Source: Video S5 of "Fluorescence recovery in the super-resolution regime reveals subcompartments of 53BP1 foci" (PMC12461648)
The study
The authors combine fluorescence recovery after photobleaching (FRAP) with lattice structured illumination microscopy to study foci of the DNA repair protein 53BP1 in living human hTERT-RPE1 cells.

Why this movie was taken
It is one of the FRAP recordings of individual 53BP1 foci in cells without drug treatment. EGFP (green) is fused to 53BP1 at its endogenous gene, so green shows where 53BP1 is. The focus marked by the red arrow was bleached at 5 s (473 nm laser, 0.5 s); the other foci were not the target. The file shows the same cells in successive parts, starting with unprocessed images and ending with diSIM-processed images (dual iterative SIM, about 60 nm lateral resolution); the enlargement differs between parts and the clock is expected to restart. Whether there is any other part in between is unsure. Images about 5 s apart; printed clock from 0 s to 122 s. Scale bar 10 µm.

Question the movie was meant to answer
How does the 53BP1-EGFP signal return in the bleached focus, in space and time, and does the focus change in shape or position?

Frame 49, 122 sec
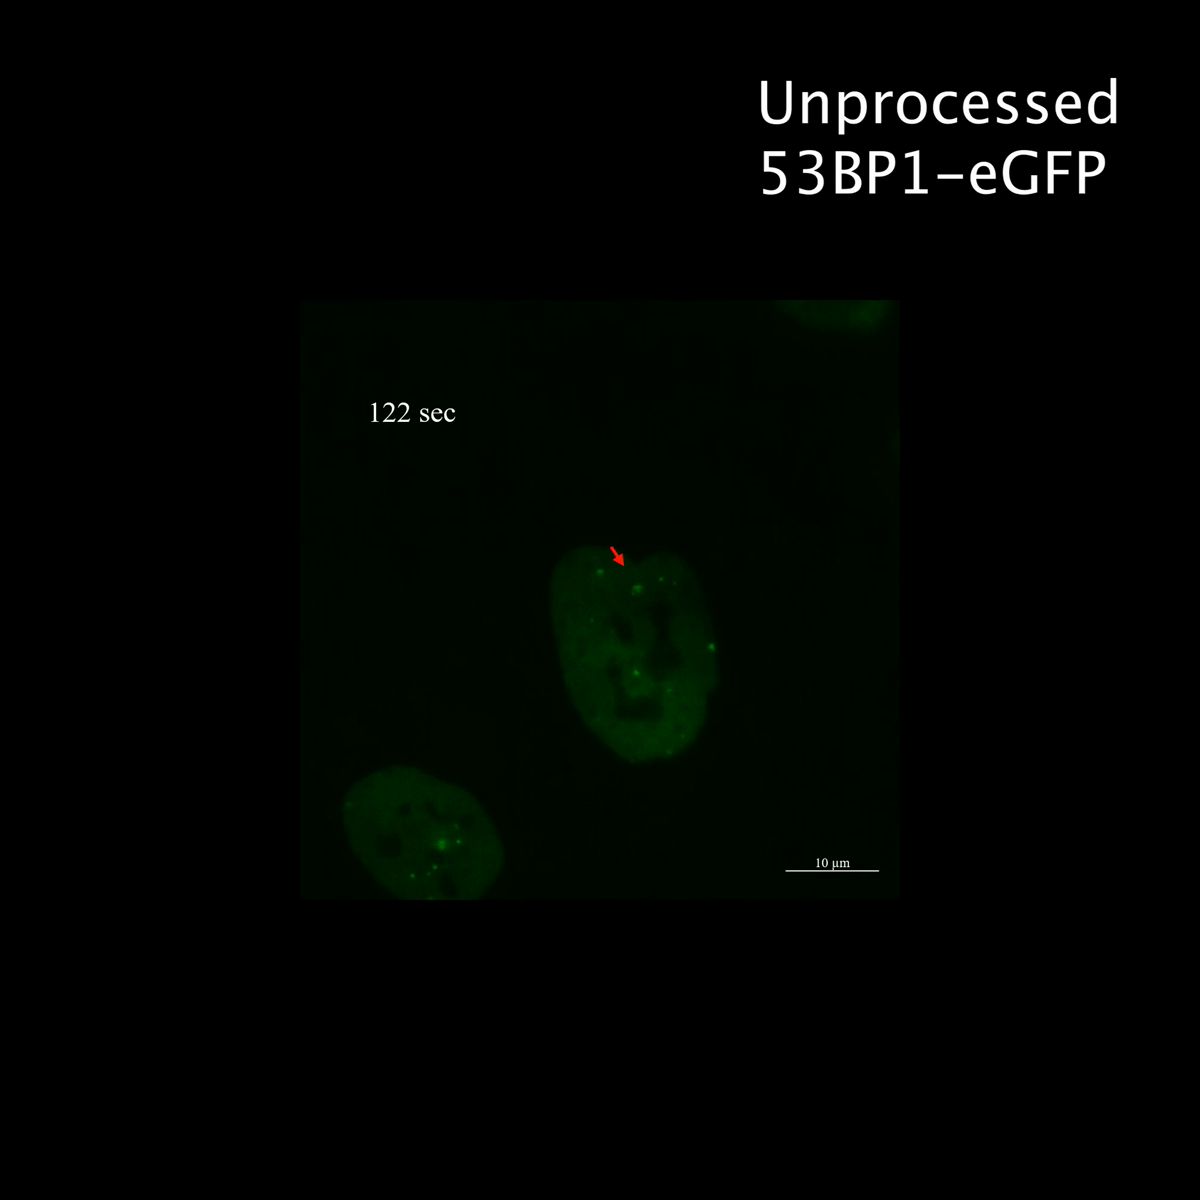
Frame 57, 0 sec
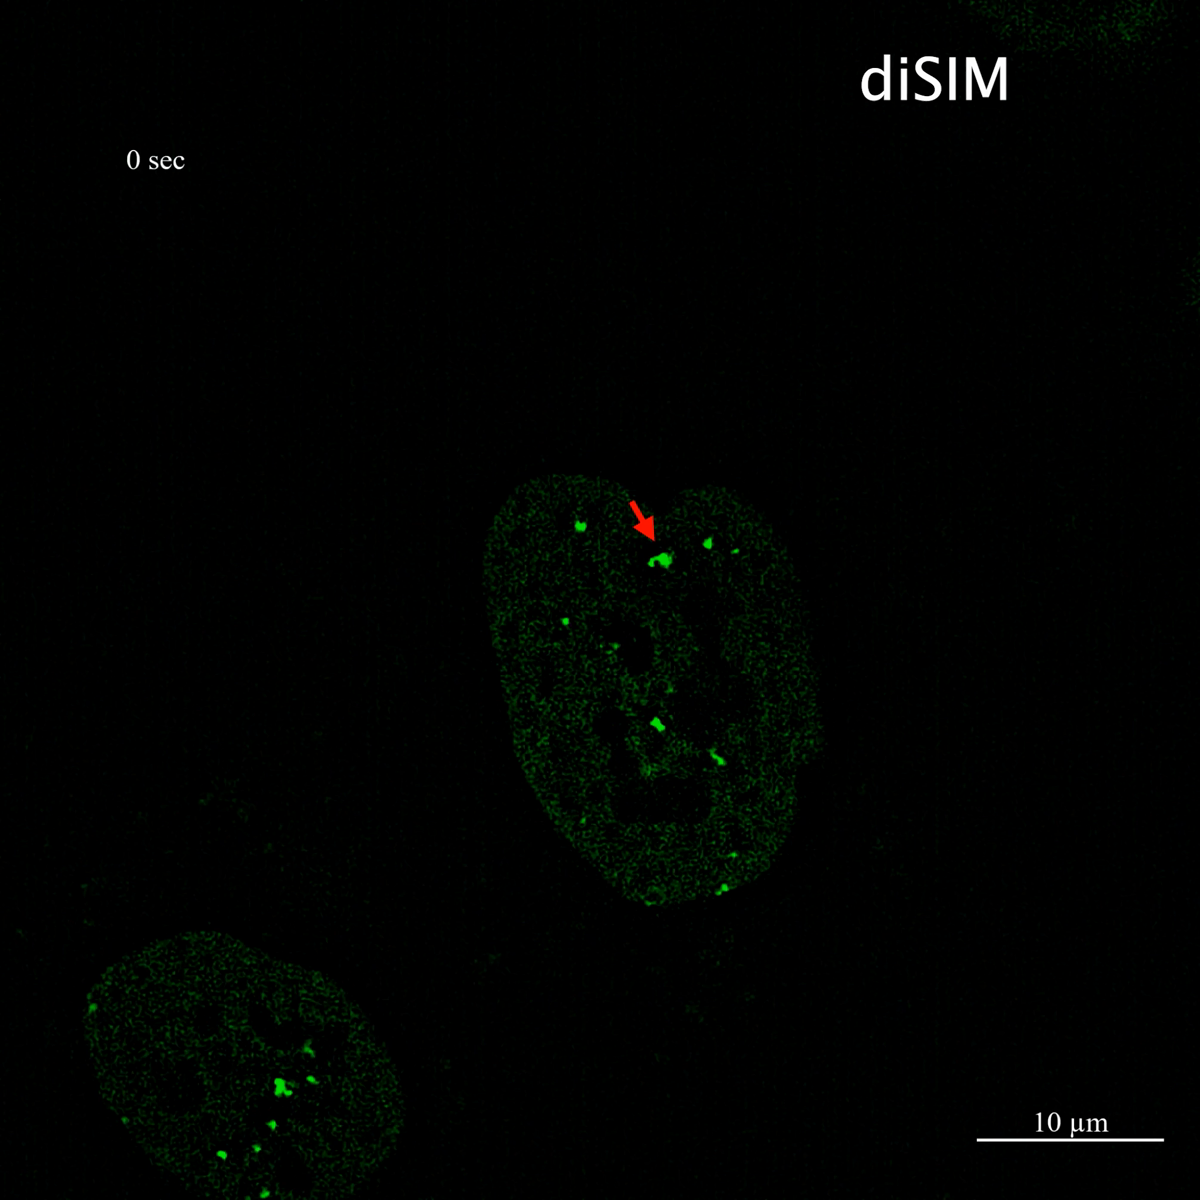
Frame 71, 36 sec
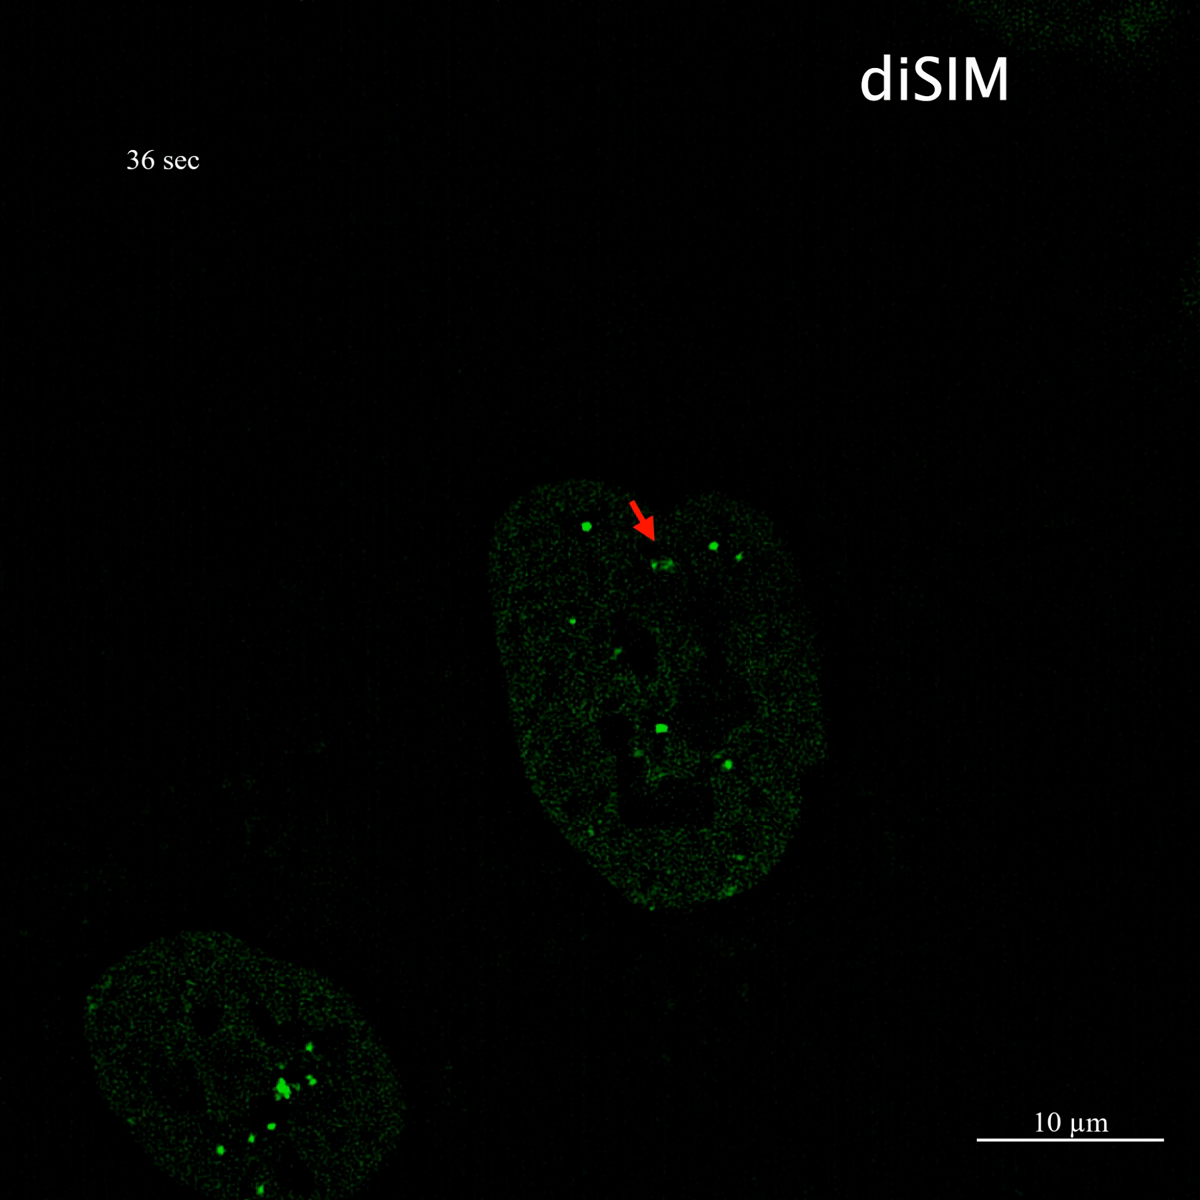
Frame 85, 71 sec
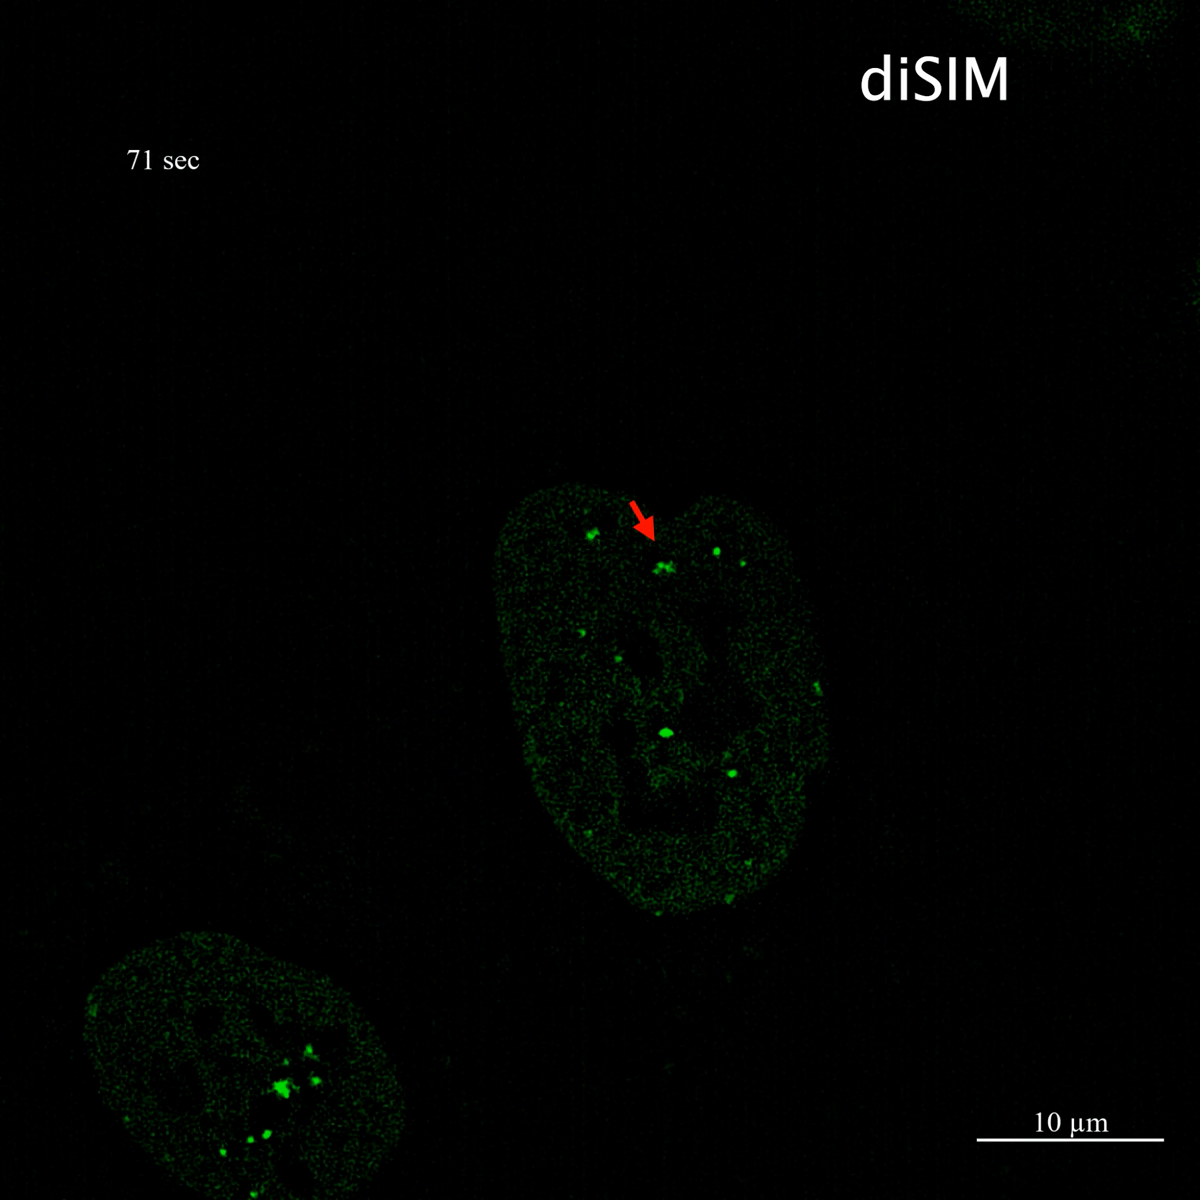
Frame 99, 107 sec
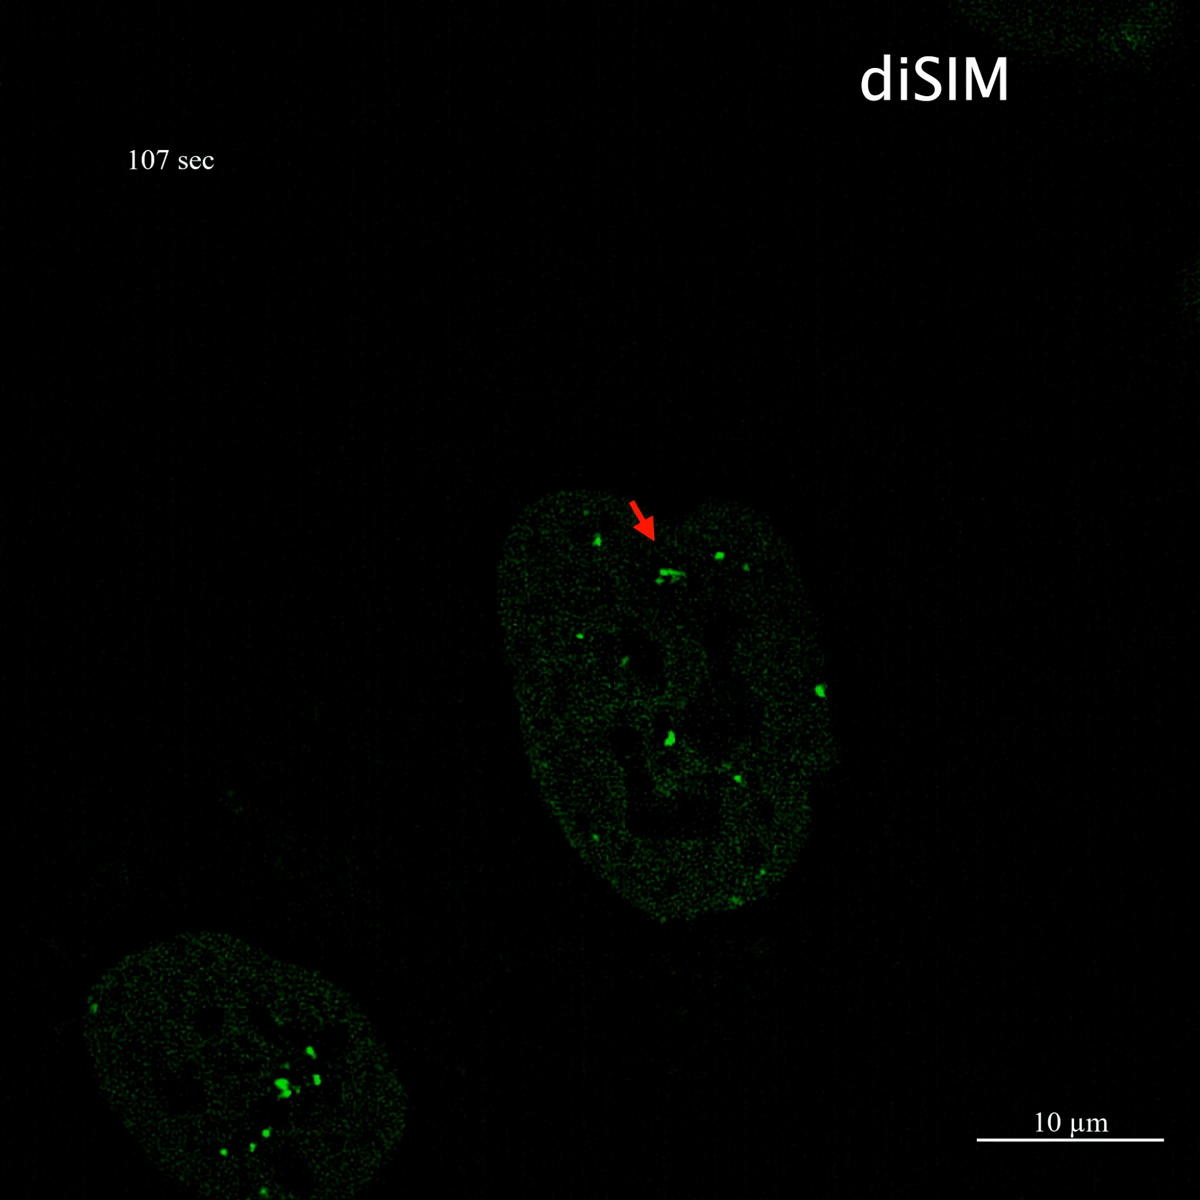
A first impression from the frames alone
Two connected parts of one 53BP1 focus refill at different paces. Seen: both parts are dark at 5 s and both show at 15 s. The small lobe then leads (nearly half of its starting brightness by 25-36 s, against about a fifth for the body), and the body has gained on it by 71 s. Known: FRAP of a focus is usually fitted with one curve, which would average such parts. Inference: subregions of one repair focus may differ in 53BP1 residence time, oligomerization or density of ubiquitinated nucleosomes. A smaller lobe having fewer sites, easier access from the nucleoplasm, tilt, or weak-signal reconstruction could also explain it. This is one focus.

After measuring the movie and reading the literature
Two parts of one repair focus refill unevenly
In one bleached DNA-repair spot, a small side lobe looked ahead of the main body for about 20 seconds of refilling, but a control spot shows similar unevenness with position, and the paper's own figure already marks this lobe as recovering earlier.

First, what is missing or against. The claim needs a control focus measured the same way, raw z-stacks, repeat bleaches and many bilobed foci. Only the first could be run, and it did not support a specific effect: with fixed bins registered on the nucleus, the lobe end of this focus recovers more than the body, but bins of the compact control focus also differ (0.12 to 0.43 at 25 s), as do those of another amorphous focus. Halves re-centred on the focus show no lead, although that measure can hide a small lobe.

What is seen: 53BP1 gathers on chromatin around DNA breaks and exchanges within tens of seconds. In one bleached focus of one cell, the small lobe is ahead of the body at 5 of 5 time points from 15 to 36 s, in diSIM grey levels and in a two-component fit of the unclipped unprocessed part, by 1.4-2.1 fold. At 10 s the body is ahead, and from 41 s on the lobe is ahead at only 7 of 17 points, so the lead is short. The first reader's fractions cannot be taken from diSIM, because the pre-bleach focus is clipped there. The fit gives 34% against 16% at 25 s. Both parts were bleached below the nearby nucleoplasm. I put a real early lead in this focus at about 65%.

What is untested: the cause. Different binding, smaller size, easier access, or movement in depth would all fit; the outline changes from frame to frame and planes are 0.5 µm apart. A full bleach cannot separate these, and published work says classical FRAP cannot tell phase separation from clustered binding.

The finding is the paper's own. Fig. 3B shows this very focus with a purple arrowhead on the same lobe, 'compartments that recover earlier'; the text and the Video S5 legend say the same, and the discussion proposes different mobilities in subcompartments. Left as new is only a curve for each part, which Fig. 3C does not give; Figs 4, S2 and S3 do not either. The nearest other paper I opened, PMC9340495, describes spatial subcompartments of repair foci, not their recovery. Searches returned no other study titled or summarised as part-by-part recovery of 53BP1 foci. The paper's statement that compact foci refill uniformly holds by eye and in centroid halves, but not in fixed bins, where clipping and edges may interfere. Low interest.

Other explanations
1) Change of shape, tilt or depth. For: the outline changes between consecutive frames, planes are 0.5 µm apart, an unbleached neighbour varies frame to frame, fixed bins of the other foci differ too. Against: the fit follows the parts and gives one sign over five points. About 35%.
2) Smaller size or easier access with the same binding. For: the lead is early and short. Against: not measured; exchange half-times of 15-20 s are slow for free diffusion over 1 µm (inference). About 25%.
3) Weak-signal reconstruction and clipped display. For: plateau before bleaching, speckle in the compact focus early after bleaching. Against: a lead is also in the unclipped unprocessed part. About 15%.
4) Uneven bleaching: both parts fell below the nearby nucleoplasm at 5 s (11.9 and 12.5 against 17.7), so unlikely, about 5%.

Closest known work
PMC12461648 (source; read in part, figures viewed): same focus and same claim; only a separate curve per part is missing. PMC9340495 (passages read): subcompartments of BRCA1, 53BP1 and damaged DNA in repair foci, spatial layout; no part-by-part recovery in the passages read. PMC9758202 (passages read): classical full or partial FRAP cannot tell phase separation from clustered binding. PMC5240115 and PMC6321197 (not opened; abstract openings): super-resolved structure of 53BP1 foci.

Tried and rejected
DiSIM fractions of starting brightness: rejected, clipped. Fixed-box curves, with a large lasting lead (0.82 against 0.27 at 71 s): rejected, the focus moves under the box. Fixed bins: not specific, the compact control differs too. Centroid halves: no lead, but not sensitive to a small lobe; not used as proof of absence. Integrated fit values: unstable. The diSIM lobe finder picked a wrong peak at 10 and 92 s. Scripts failed at checks and were rerun. Not possible here: raw z-stacks, repeat bleaches, many bilobed foci, mutants.

